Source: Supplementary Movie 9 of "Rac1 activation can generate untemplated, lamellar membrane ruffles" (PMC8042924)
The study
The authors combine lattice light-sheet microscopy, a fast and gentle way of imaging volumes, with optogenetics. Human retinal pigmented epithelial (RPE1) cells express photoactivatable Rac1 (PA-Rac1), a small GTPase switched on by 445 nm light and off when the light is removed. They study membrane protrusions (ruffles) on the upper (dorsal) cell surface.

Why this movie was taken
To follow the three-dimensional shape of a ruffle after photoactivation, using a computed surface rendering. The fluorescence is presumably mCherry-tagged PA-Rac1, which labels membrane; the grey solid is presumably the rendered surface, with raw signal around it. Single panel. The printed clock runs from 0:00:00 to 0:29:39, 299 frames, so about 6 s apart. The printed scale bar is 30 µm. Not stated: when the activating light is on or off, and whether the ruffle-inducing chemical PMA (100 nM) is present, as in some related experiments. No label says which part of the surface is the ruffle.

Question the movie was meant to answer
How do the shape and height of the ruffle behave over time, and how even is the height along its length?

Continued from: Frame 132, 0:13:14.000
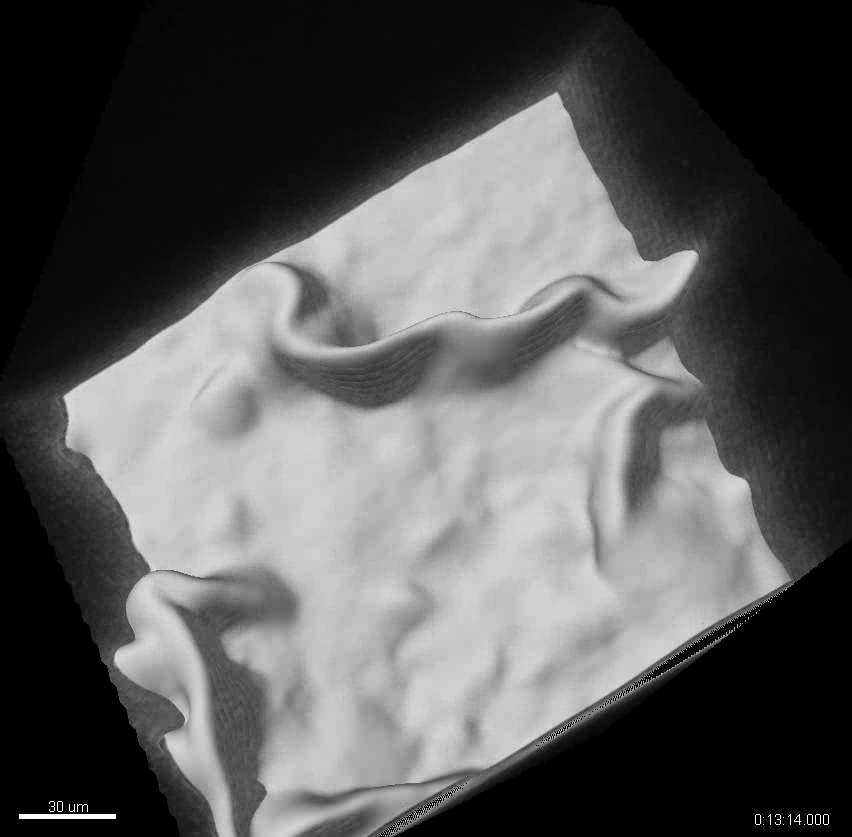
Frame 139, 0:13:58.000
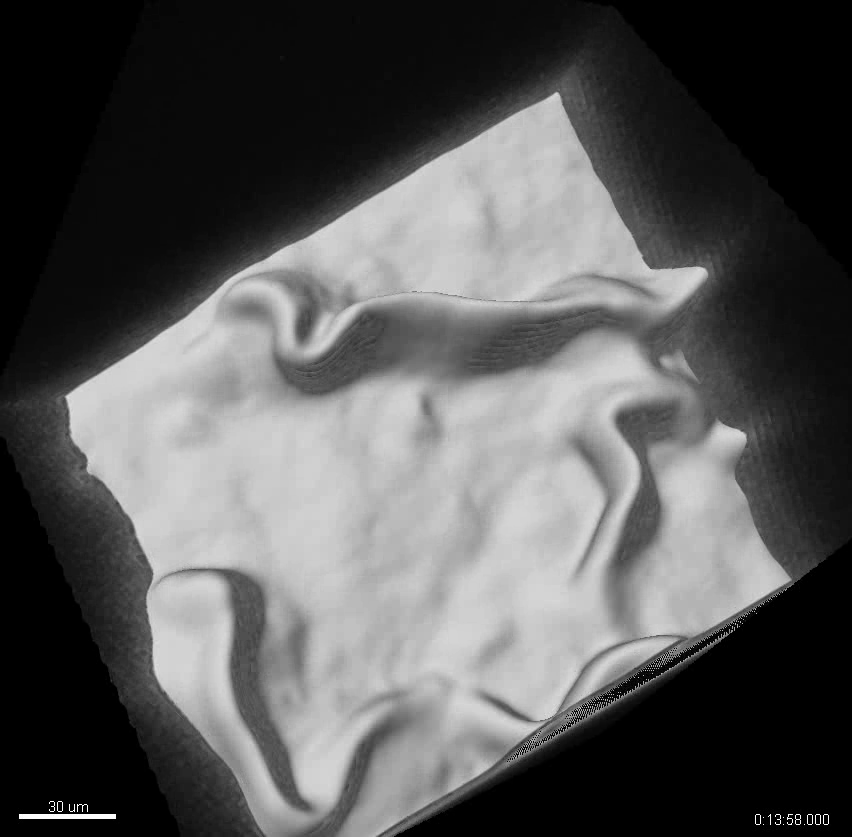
The cell smooths its longest ruffle along most of its length while concentrating the bend at the inner end. The middle sag flattens from about 13:27 and its face becomes broader and more even, leaving a tight V-shaped kink beside the hook. Actin has probably filled in the low middle stretch, while surplus edge is pushed into that kink; height is therefore more uniform in the middle than at the ends.

The slit between wall and lip disappears, leaving only a small notch near the sheet edge. This strengthens the case for cup closure, but without a separate internal vesicle, merging in the surface fit remains possible.

The branching ridge re-extends and buckles into a zigzag, so its loss of support was temporary. The lower-left ruffle sheds its side lobes and its side mound sinks. The lower-margin ridge arches inward about 30 µm in 44 s by the printed bar; if that bar is right, new folds rising ahead or fitting probably helped, and if distances are overstated, actin-driven travel could be enough.

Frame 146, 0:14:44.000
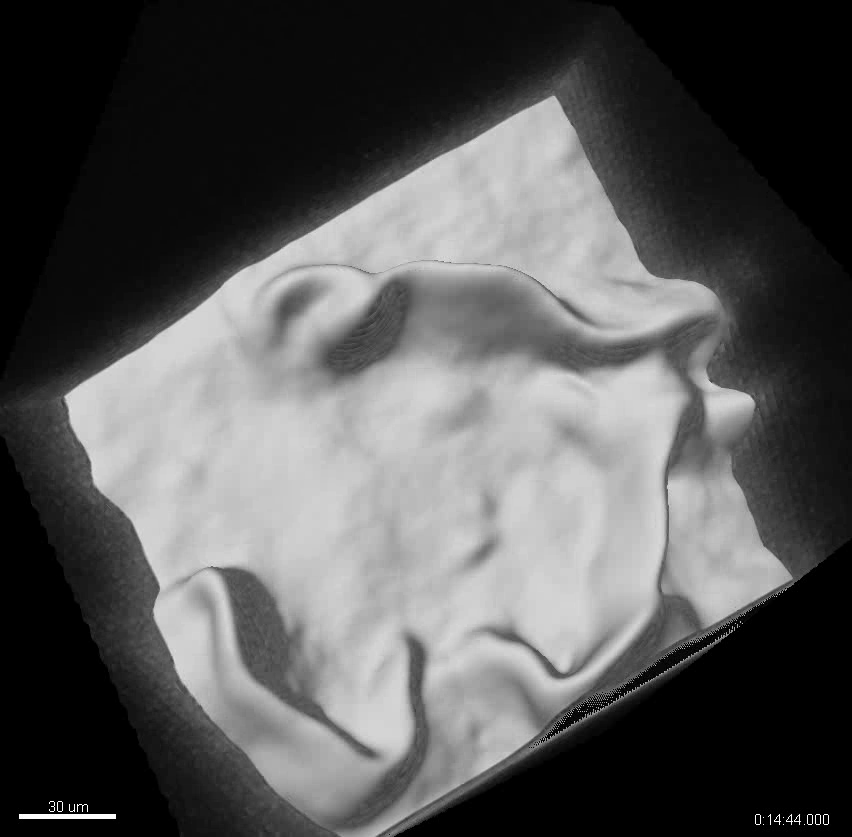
The cell links its separate ruffles into a nearly continuous rim around a flatter centre. The branching ridge loses its zigzag by 14:24, lengthens to the lower-margin ridge by 14:31 and shifts about 15 µm outward. Its small side fold fades into a broad slope while its outer face narrows almost to a line, so the membrane is probably leaning over as actin pushes from the inner flank; the surface fit may hide an overhang. By 14:44 its inner end also meets the long wall's outer end. That margin stays notched and no separate vesicle is visible, so cup sealing remains unproven.

The long wall's evenness was brief: from 14:24 its outer part bows inward as its middle bows the other way, consistent with renewed buckling. Its V-shaped kink closes by about 14:37, leaving a hollow mound, as if adjoining folds had pressed together. Meanwhile, the lower-margin crest steepens into a spur, forming a U with the lower-left ruffle.

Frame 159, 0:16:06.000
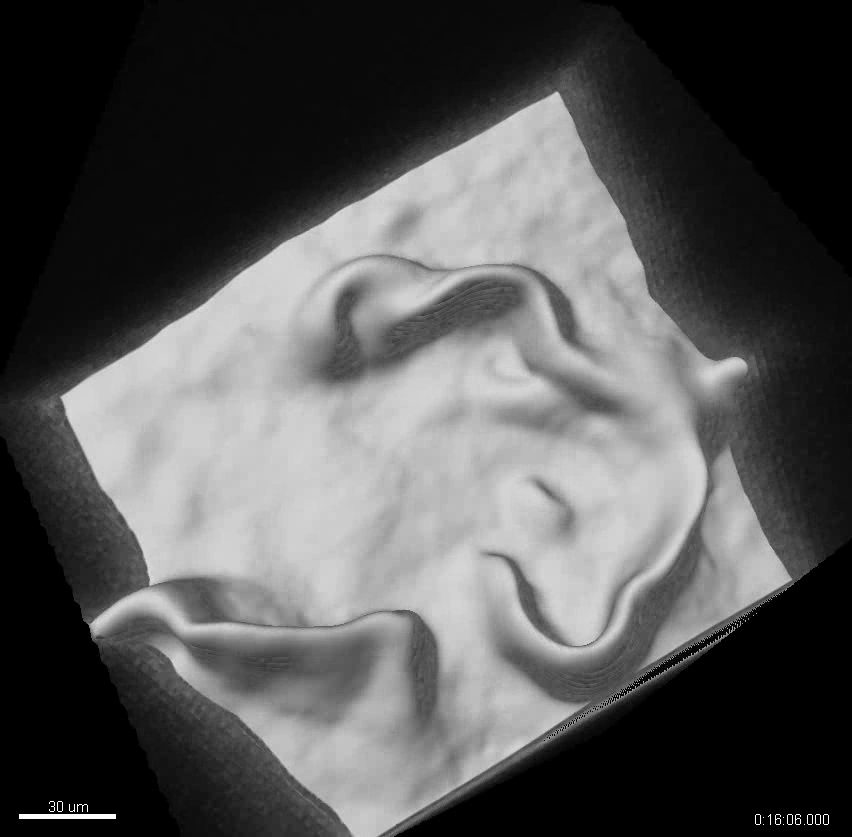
The cell breaks the rim it had just built into three ruffles that behave independently. The long wall's outer end sinks from about 15:29 into a smooth slope, severing its link to the branching ridge, while its middle raises a steep face toward the centre. Actin is probably being lost at the end as assembly continues in the middle, so relief along this wall is uneven again. The margin notch fades to a small knob with no separate vesicle, so flattening now explains the lost pocket as well as cup closure does.

The branching and lower-margin ridges instead consolidate into one deep U, their inner tip extending about 25 µm toward the centre. The lower-left ruffle absorbs the neighbouring spur by about 15:29, then straightens into a broad-faced wall ending in a hook. Its crest shifts roughly 40 µm in 82 s by the printed bar. Actin growth, a leaning sheet, or gained height in this tilted view could each contribute, and speed cannot choose between them while the bar is in doubt. A small fold sharpening inside the U shows that ruffling also restarts in flatter membrane.

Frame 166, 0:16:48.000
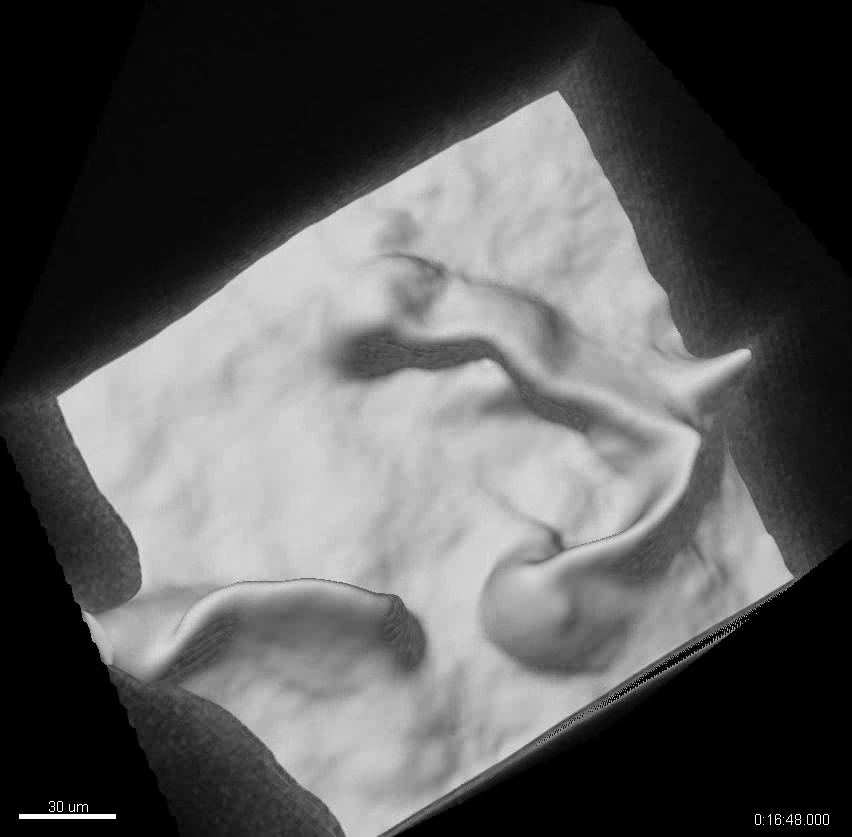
The cell closes the deep U into a rounded, pouch-like fold while rebuilding the ridge that had just broken. Its two limbs converge gradually until about 16:30, then faster, narrowing a gap of roughly 30 µm to a crease by 16:42. Actin pushing inward along both limbs, or contraction around the rim, could do this. In macrophages, most macropinosomes form when neighbouring ruffles collide in this way (PMC8355319). The bulge is about 45 µm wide by the printed bar, which would be huge for a macropinosome, but that bar may be too generous. The lasting crease is the better sign that the limbs have folded together, or been merged by the fit, without sealing.

The long wall's outer end regrows after 16:18 and meets the pouch's outer limb at a sharp corner by 16:42, so the break I reported was temporary. At its opposite end, the hollow mound flattens, so relief has shifted outward along this ruffle. The small fold inside the U fades by about 16:30, a brief trial of ruffling. The lower-left wall bows inward about 14 µm into a smooth arch, while the margin knob lengthens into a spike.

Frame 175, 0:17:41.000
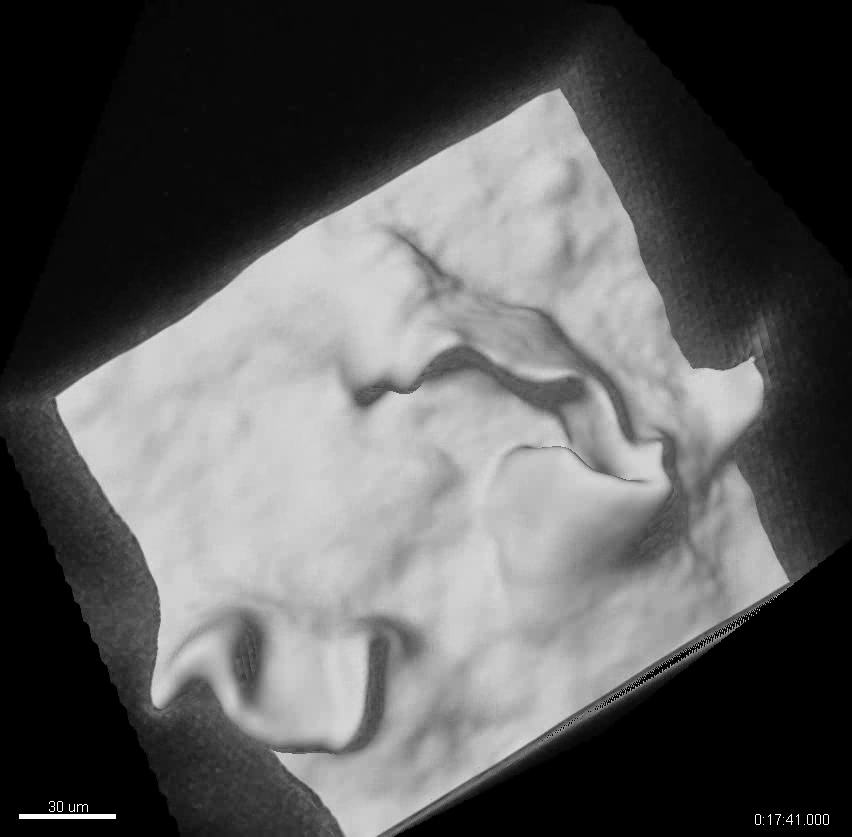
The cell turns the lower-left ruffle inside out: its middle swings from an inward arch to a deep pocket bulging toward the lower margin, while both ends move only about 10 µm. The arch is flattening by 17:00 and reversed by 17:12, and the edge continues outward, shifting roughly 50 µm by 17:41. By the printed bar that is about 1 µm/s, well above the 0.18 µm/s of circular dorsal ruffle fronts (PMC5481797), which favours a tall, flexible sheet flopping over between anchored ends. If the bar overstates distances several-fold, actin growth alone could nearly keep up. The steadily deepening pocket between fixed ends fits either, with actin lengthening the edge.

The pouch reopens instead of sealing. From about 17:17 its rounded bulge spreads into a broad slope under a thin lip, supporting my view that the crease was folding or fitting rather than fusion. That lip swings toward the long wall, narrowing their shared hollow to a channel about 15 µm wide, still open.

The long wall smooths into an arc by 17:17, then crumples again at both ends, so its smooth phase lasts under half a minute. Its inner face becomes narrow, suggesting lost height there, while the margin spike broadens into a flap.

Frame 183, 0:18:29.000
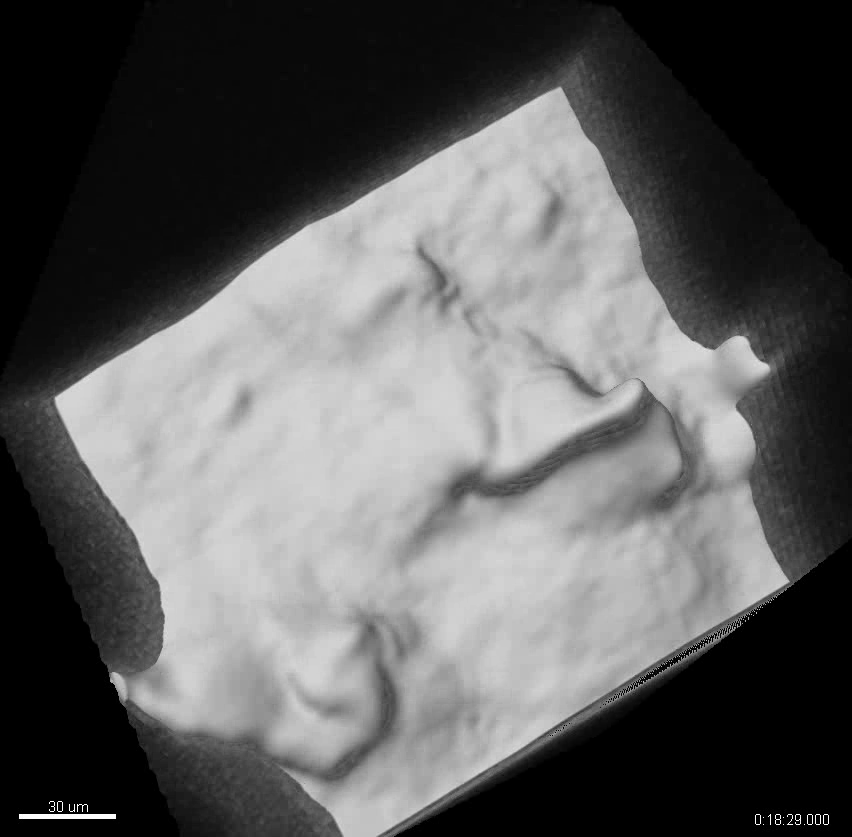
The dorsal surface loses much of its steep relief here, as its two largest central folds collapse together. Outside the lower-left ruffle, the steep-faced area falls by about a third between 17:41 and 18:05, and then holds. The pouch lip meets the long wall by 17:47, and by 17:59 their channel has given way to a smooth mound. Flexible sheets flopping together or actin driving the two edges into contact could do this. No separate vesicle appears, so sealing remains unproven. The long wall's inner stretch is lost at the same time, leaving a stub, which fits its earlier loss of height.

The mound barely changes until 18:11. Its flank then sinks, and by 18:22 a steep wall about 60 µm long joins the stub to the mound's outer corner. Actin probably still supports this crest while the membrane in front drops, so what the cell gains here is steepness, not necessarily height.

The lower-left pocket narrows, then softens from about 18:11 into a broad slope with a small crease, suggesting its inner side is losing support while its curved outer rim persists. Meanwhile, the margin flap shrinks and a knob-like protrusion grows there by 18:22, so ruffle lifetimes remain local.

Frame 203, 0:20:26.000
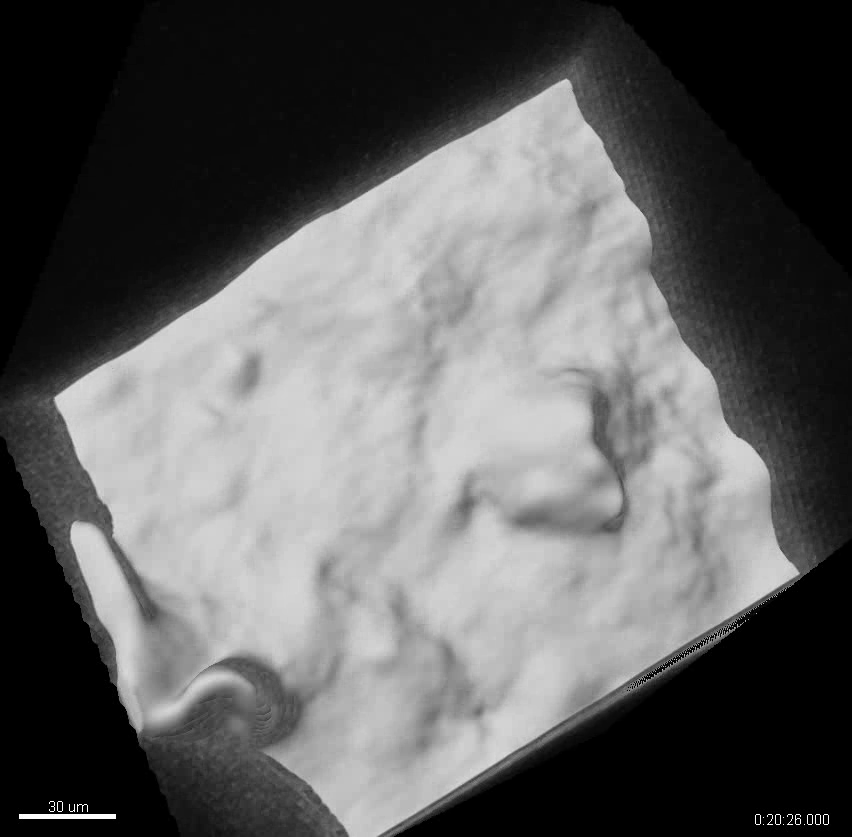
The cell flattens most of its remaining dorsal relief while the lower-left ruffle grows, which argues against a uniform loss of Rac1 drive. From 18:46 a crest rises at that ruffle's marginal end, and by 19:09 it is a winding wall. Its curved outer rim meanwhile draws in about 30 µm to a tight cup by 19:27, so the rim I described as persisting soon gave way. The wall holds until 19:44, then swings outward by 20:08 into a V, with one straight limb of about 65 µm and one curled limb. Actin probably supports a tall sheet that flops and folds at a hinge.

The central wall hooks into a cup by 19:09, narrows to a crease by 19:27, and becomes a sinking mound after 20:08. This sequence resembles macropinocytic closure, but folding over fits equally well because no separate vesicle appears.

The margin knob splits, then rounds down. Near the sheet's upper corner, a short step that is already faint at the start of this interval lengthens into a curved crest, is sharpest around 19:44, and has gone by 20:26. A ruffle can thus still start and run its course in otherwise flattening membrane, over about two minutes.

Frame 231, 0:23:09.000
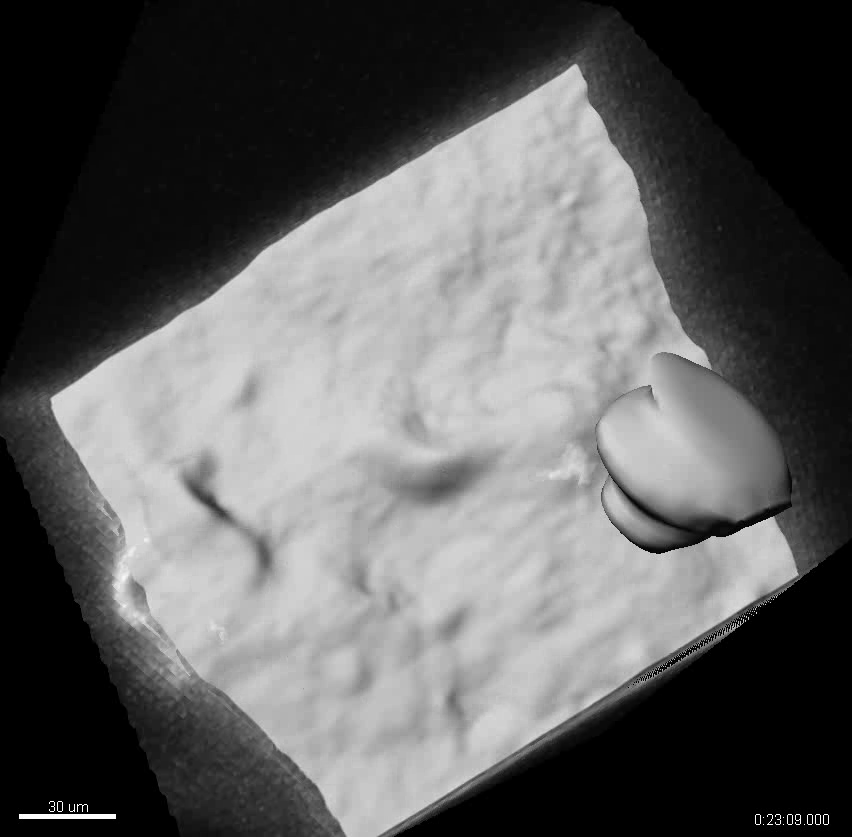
The cell now lets its last large ruffle down, so most of the dorsal surface is low. From 20:55 the lower-left V becomes a softer S-shaped step, loses its curled limb by 21:53, and leaves a crest about 40 µm long, down from well over 100 µm. The central mound sinks over the same two minutes. Actin disassembly and tension have probably overtaken assembly at both sites. This weakens my earlier argument against a shared fall in Rac1 drive: decline may simply have been staggered. Membrane signal emerges beside both by 22:16, so some folds probably persist beneath the fitted surface.

Opposite them, a small lobe at the sheet's outer margin appears by 22:16 and enlarges by 22:40, a modest local fold that is still in place at 23:03. A much larger, smooth body, closed except for one flat cut face, appears over the lower part of the sheet at 23:03 and lies over the outer margin six seconds later, about 100 µm away by the printed bar. It did not grow from the lobe, and the membrane it has passed over is unchanged. It is most likely detached debris drifting through the medium, not a ruffle.

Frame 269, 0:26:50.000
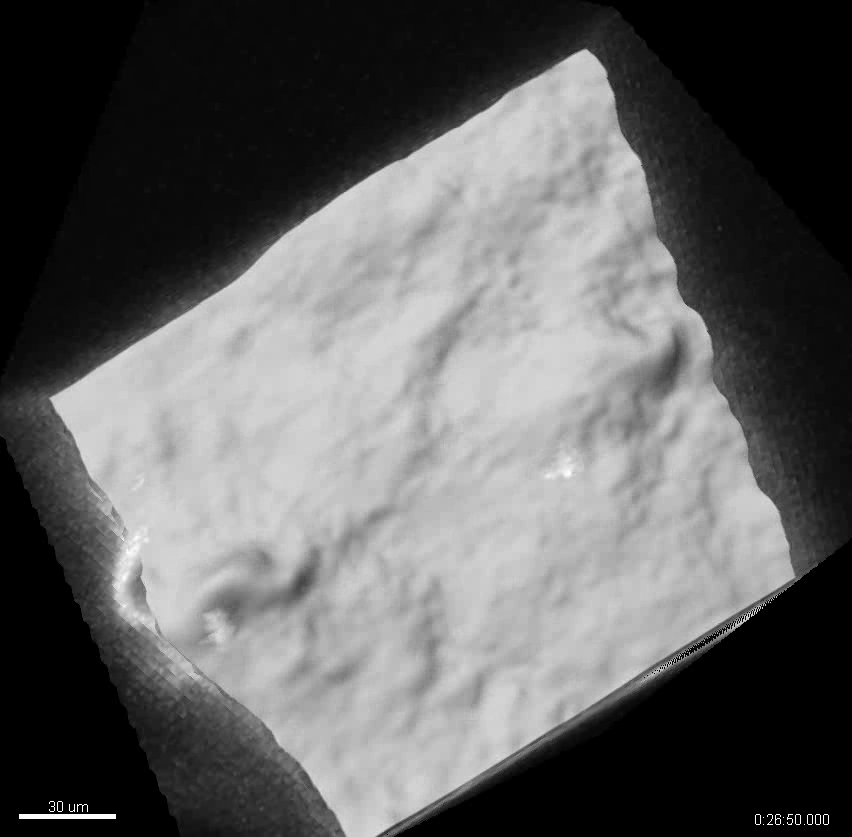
The cell keeps most of its dorsal surface low, but still restarts small ruffles, so its capacity to build actin protrusions is not gone. The central mound has flattened by 23:43, while the lower-left ruffle survives as a steep step about 30 µm long. That step nearly fades by 24:25, re-steepens by 24:42, hooks over by 25:34, then softens into a low S. Actin assembly probably faltered and recovered there. The ruffle drifts roughly 20 µm toward the lower-left margin in three minutes, about 0.1 µm/s by the printed bar, a pace that actin turnover can explain.

The lobe at the outer margin sinks from about 23:14 and is nearly flat by 24:13. Near the same margin, another fold rises to about 35 µm long between 25:34 and 26:14, then shortens and softens by 26:50. These brief, partial rebounds fit residual Rac1 activity or ordinary ruffling; the light timing cannot separate them.

The drifting body is leaving the view by 23:14 and does not return, and the membrane it crossed looks as it did before, which supports debris. The compact membrane patches stay put, suggesting stable folds that the fitted surface misses.

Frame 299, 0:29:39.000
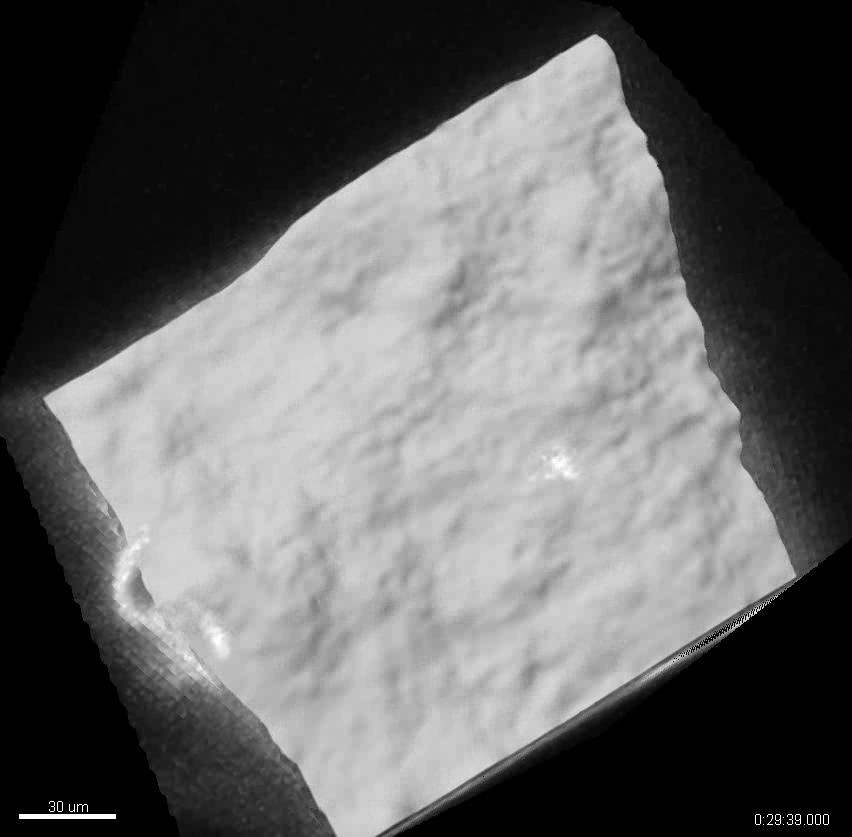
The cell lets its last two large ruffles down, but each first makes a final effort. Near the outer margin, the fold I described as softening re-steepens into a hooked crest by 27:47, sharpens at 28:15, then spreads into a wall about 40 µm long by 28:43. That wall breaks into rough steps by 29:11 and is gone by 29:39. Actin probably lost support piecemeal along it, letting tension flatten the sheet within about a minute.

The lower-left ruffle steepens again until 27:47, rounds and softens by 28:43, shows a small hook at 29:11, then disappears. From 28:43 the membrane patch at its base brightens and lengthens slightly, to about 10 µm, as the ruffle's edge withdraws from over it. The ruffle's membrane may be collapsing into that dense fold, or the sinking fit may simply uncover it.

The fine grain that now covers the whole sheet changes almost completely from one time point to the next and has grown even where no ruffles stood, so it is mostly noise in the fit, not tiny ruffles. The near-coincident final loss fits waning Rac1 drive, but without the light timing, ordinary ruffle turnover remains possible.

